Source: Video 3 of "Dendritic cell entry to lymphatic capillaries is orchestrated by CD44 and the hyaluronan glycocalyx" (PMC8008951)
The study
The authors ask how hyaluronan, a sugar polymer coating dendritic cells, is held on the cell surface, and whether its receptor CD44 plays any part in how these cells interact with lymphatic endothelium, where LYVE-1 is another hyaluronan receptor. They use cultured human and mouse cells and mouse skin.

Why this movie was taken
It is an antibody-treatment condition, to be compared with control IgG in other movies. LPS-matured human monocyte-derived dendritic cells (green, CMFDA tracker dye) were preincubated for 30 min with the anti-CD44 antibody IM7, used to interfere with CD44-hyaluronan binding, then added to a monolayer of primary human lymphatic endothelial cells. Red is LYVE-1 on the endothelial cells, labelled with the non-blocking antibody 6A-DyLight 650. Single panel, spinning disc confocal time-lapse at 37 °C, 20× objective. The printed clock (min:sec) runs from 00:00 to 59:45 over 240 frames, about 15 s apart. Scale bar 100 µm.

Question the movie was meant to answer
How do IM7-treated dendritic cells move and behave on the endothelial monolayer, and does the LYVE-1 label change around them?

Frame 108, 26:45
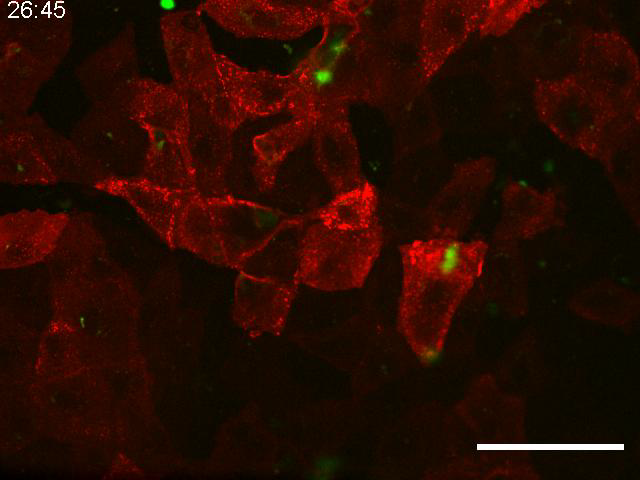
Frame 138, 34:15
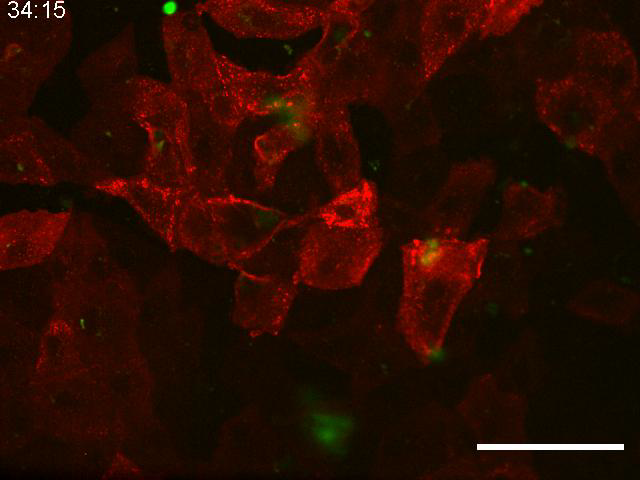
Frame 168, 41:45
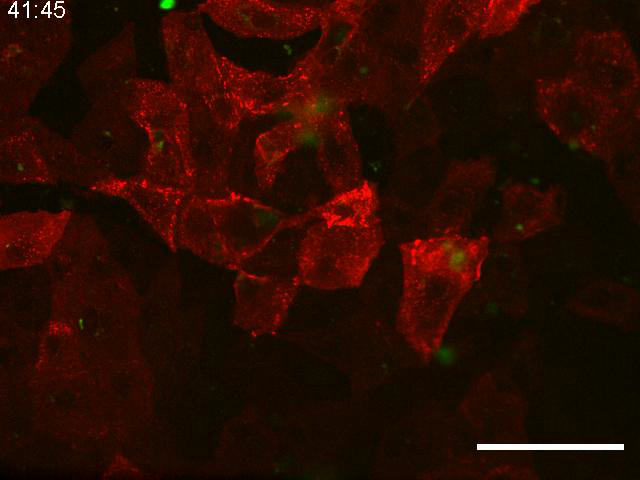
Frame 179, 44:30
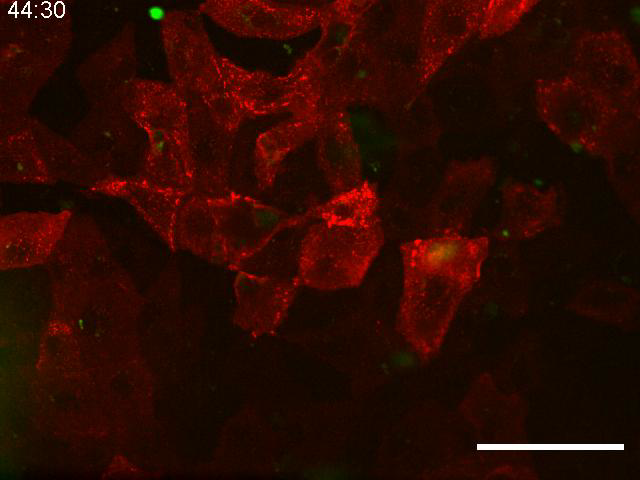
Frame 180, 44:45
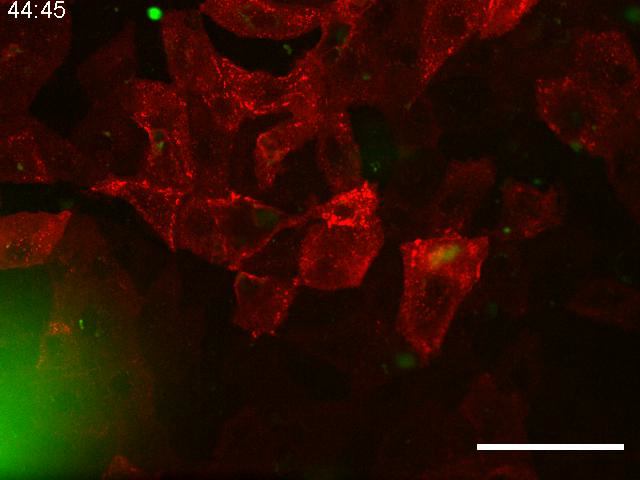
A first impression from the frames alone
A LYVE-1-positive tuft grows at the margin a dendritic cell repeatedly visits. Seen: early on this strip beyond the upper margin has little LYVE-1. From about 23:45 to 30:30 small speckles appear there, and by about 50:00-59:45 they form a fan-like tuft. The dendritic cell on this endothelial cell lies at or across this margin several times (about 19:45, 23:45, 39:15 and 47:45-50:15). The notes followed LYVE-1 under the dendritic cell, not this slow change outside the old border. Inference: the endothelial cell may be extending ruffles or retraction fibres, its neighbour may be redistributing LYVE-1 at their junction, or dendritic-cell contact may leave LYVE-1-bearing membrane behind. A delayed local response would be missed by looking only for rings around the dendritic cell. Spontaneous edge remodelling is the simpler explanation.

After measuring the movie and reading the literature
Creeping lymphatic cell grows a speckled front edge
In one lymphatic endothelial cell, a speckled LYVE-1-bearing front grew over an hour while the nucleus and rear shifted the same way, and half of that growth came before dendritic-cell dye first reached the spot, though a dendritic-cell effect could not be ruled out without a control lacking these cells.

Two needed tests cannot be run: no movie lacks dendritic cells, and nothing marks membrane, actin or junctions. What follows concerns one tuft on one cell.

The observation is real. LYVE-1 in a fixed strip outside the upper border rises from about 60 to 92 grey levels while the neighbour and a left-hand strip stay flat; bleach-corrected it reaches 103 and speckle contrast rises fourfold. The field barely drifts and no frames repeat. Compression and deconvolution make single speckles untrustworthy, not the steady rise.

The growth is wider than a tuft: one connected band runs along the margin to the right corner. The nuclear patch moves up 9-10 pixels and the rear tip retracts 9-12, at three thresholds each; the right half of the front advances 9-16 pixels but the left half only about 1-4. The cell is therefore shifting and reshaping toward the upper right by some 6-11 µm. A ruffled or lamellipodial front over the neighbour is the simplest reading, but that structure is inferred.

A local dendritic-cell trigger fits less well. A faint band exists by frame 60, and 53% of growth precedes dye entry near frame 154. Growth is not concentrated in visits (p = 0.33 and 0.55), and the right corner more than doubled before its first visit.

Some measurements point the other way. Growth is fastest around the visit at frames 195-205, and zero-lag correlation is weakly positive. Among matched margin tiles in this movie, 12 of 24 visited against 25 of 89 unvisited brightened (p = 0.08 on mean rise). This did not repeat in V1 (4/15 vs 10/44) or V4 (6/24 vs 32/89), which were other treatments. In V2, LYVE-1 specks cluster beside and behind an adherent dendritic cell under control IgG. I therefore keep contact at about 12%, and an hour-long effect of the resident dendritic cell on the whole endothelial cell at about 8%.

The fan-like tuft was not seen in V1 or V4 on whole-field sheets or the crops inspected, so its exact form is a single example, although brightening beside unvisited margins is common.

The paper's text, Figs 3, 4, 5 and S5 and the review passages read do not report it. The nearest opened paper describes continuous lamellipodia-like remodelling of LYVE-1-positive lymphatic overlaps; endothelial lamellipodia overlapping neighbours in monolayers are also known. What remains new is one live example with a LYVE-1 label. Interest is low.

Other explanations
1) Dendritic-cell contact induces growth or leaves LYVE-1-bearing material: about 0.12. For: the cell stays on this endothelial cell nearly throughout; in V3, 12/24 visited tiles against 25/89 unvisited rose by more than 15 levels (mean 17.5 vs 9.6, tile permutation p = 0.08; 9/21 vs 23/86 without the index cell). In V2 (control IgG) LYVE-1 specks cluster next to and behind an adherent dendritic cell, so contact-associated specks do occur. Against: not repeated in V1 (4/15 vs 10/44, p = 0.45) or V4 (6/24 vs 32/89, p = 0.77) (neighbouring tiles are not independent); growth starts before local contact; outer-left visits left no lasting signal. 2) Neighbour redistributes LYVE-1: about 0.10; its signal away from the junction is flat, but the cell of origin of the tuft is unresolved. 3) Retraction fibres: about 0.03; this border advances. 4) Compression, deconvolution, focus or bleed-through explains the whole change: about 0.05; they affect texture, not the steady rise and border displacement.

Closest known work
Nearest: PMC12058511 (opened by passages): LYVE-1+ lobes of lymphatic endothelium are lamellipodia-like overlaps that continuously remodel. Same cell type and kind of remodelling; differs in being in vivo or stretch/CDC42 driven, without a dendritic-cell test. PMC7815704 (opened by passages): spontaneous 1-5 µm junction-associated lamellipodia overlap adjacent endothelial cells and allow migration within a monolayer; VE-cadherin/actin, no LYVE-1. PMC11294460 (opened by passages): dendritic cells on lymphatic endothelium, no such tuft in passages read. Abstract only: PMC7152780, PMC7411154, PMC4773521. Left as new: only one live LYVE-1-labelled example under IM7-treated dendritic cells.

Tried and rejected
Drift, duplicate frames and bleaching; bleed-through; visit-locked growth by circular shifts, with and without a three-minute tail, and by lagged correlation (rho 0.08-0.22). The brightening-site map found 62, 55 and 70 sites in V3, V1 and V4, with 37, 29 and 49 having fewer than five visit frames; in V3 that makes 25/62 visited against 27% of edge pixels, an excess that prompted the matched tile test. Map sites include interior and compression changes, so they are not tuft counts. Dropped from my first version: the claim that visits and advance run opposite, and rigid whole-cell translocation. Fixed-threshold centroid not used: bleaching and merging bias it.

